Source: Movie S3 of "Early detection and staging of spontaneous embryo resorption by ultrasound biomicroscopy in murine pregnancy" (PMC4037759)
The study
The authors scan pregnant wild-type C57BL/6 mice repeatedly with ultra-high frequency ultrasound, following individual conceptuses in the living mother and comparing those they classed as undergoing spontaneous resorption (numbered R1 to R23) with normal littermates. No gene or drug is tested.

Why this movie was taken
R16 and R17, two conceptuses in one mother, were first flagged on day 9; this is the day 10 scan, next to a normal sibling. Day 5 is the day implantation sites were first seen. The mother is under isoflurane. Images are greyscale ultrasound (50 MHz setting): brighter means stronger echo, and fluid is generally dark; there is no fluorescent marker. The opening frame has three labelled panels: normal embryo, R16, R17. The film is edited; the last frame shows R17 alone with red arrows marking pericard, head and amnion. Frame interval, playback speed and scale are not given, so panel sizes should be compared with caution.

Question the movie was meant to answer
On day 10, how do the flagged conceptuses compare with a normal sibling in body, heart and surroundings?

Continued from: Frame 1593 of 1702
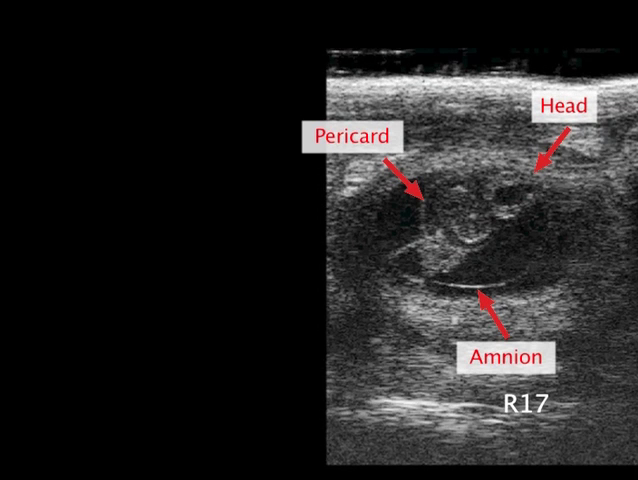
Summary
Each mouse embryo depends on a loop: its heart drives blood through body, yolk sac and placenta, exchange with the mother feeds growth, and growth enlarges that circulation. This edited, single-day scan shows three states of that system, not resorption unfolding; times are frame numbers because no interval is given. The normal sibling (105–685) has a large, chambered body with probable brain ventricles, a labelled heart, umbilical cord (549), placenta, and an amnion close to the wall. R16 (837–1069) is a compact, curled embryo in a thin sac, with fluid persisting outside it; the authors label its heartbeat normal (901). R17 (1221–1593) is a small embryo in roomy membranes, with heart (1461), then pericardium, head and amnion (1593), marked by the authors. Most of the film replays short clips: R16 every 27 frames (54 when enlarged) and R17 every 30. Repetition is therefore neither a rhythm nor proof of stability. Within R16's clip the conceptus slides once sideways and back with deeper maternal tissue under a still abdominal wall, fitting maternal breathing or gut movement. Growth, death or breakdown in progress is not shown.

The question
Partly answered. In body, the flagged conceptuses look smaller or less elaborated than their sibling: compact in R16 (865), and a small head and body in a wide sac in R17 (1221, 1593), against the sibling's large body (105, 549). Missing scale and oblique planes prevent measurement across panels, but the authors' day 9 film (Movie S2) already describes both as visibly smaller with the same features, which favours delay. In heart, R16 beats normally according to the label at 901; R17's heart is named, but its function is unstated, and its pericardial chamber is about one and a half times as wide as its head in the labelled section (1593). I could not separate beating from tissue shift in any embryo. In surroundings, both flagged embryos have conspicuous fluid outside the inner membrane, while the sibling's amnion lies near a thick placental wall (685). This film alone does not prove impending resorption; the authors' day 11 film (Movie S4) reports R17 dead and R16 resorbing, its heart compressed by pericardial effusion.

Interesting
R17's pericardial chamber looks disproportionately large (1461–1593). Pericardial effusion from failing circulation could explain it, as could a large heart section beside a grazed head. The same authors report excess pericardial fluid with a greatly reduced heart rate in another day 10 conceptus, R15 (Movie S5), and mouse mutants with pericardial edema can still show contractions at E9.5 (PMC4549247). Moderate confidence in the proportion, low in the cause; Doppler flow, heart rate and a measured 3D volume, then histology, would test it.

R16's labelled normal heartbeat one day before the authors report it resorbing suggests that a beating heart is a late, insensitive alarm, with small size appearing first. Alternatively its circulation was sound on day 10 and failed quickly for a separate reason. Low confidence from one embryo; serial heart rate and umbilical flow between days 9 and 11 would separate these.

Both flagged embryos retain broad fluid outside the presumed amnion (865, 1593), whereas the sibling's amnion lies close to the wall. They may resemble younger embryos, with delay preceding breakdown, or fluid may have accumulated abnormally. Moderate confidence in the compartments, low in the cause; somite counts, membrane histology and comparison with younger normal embryos would decide.

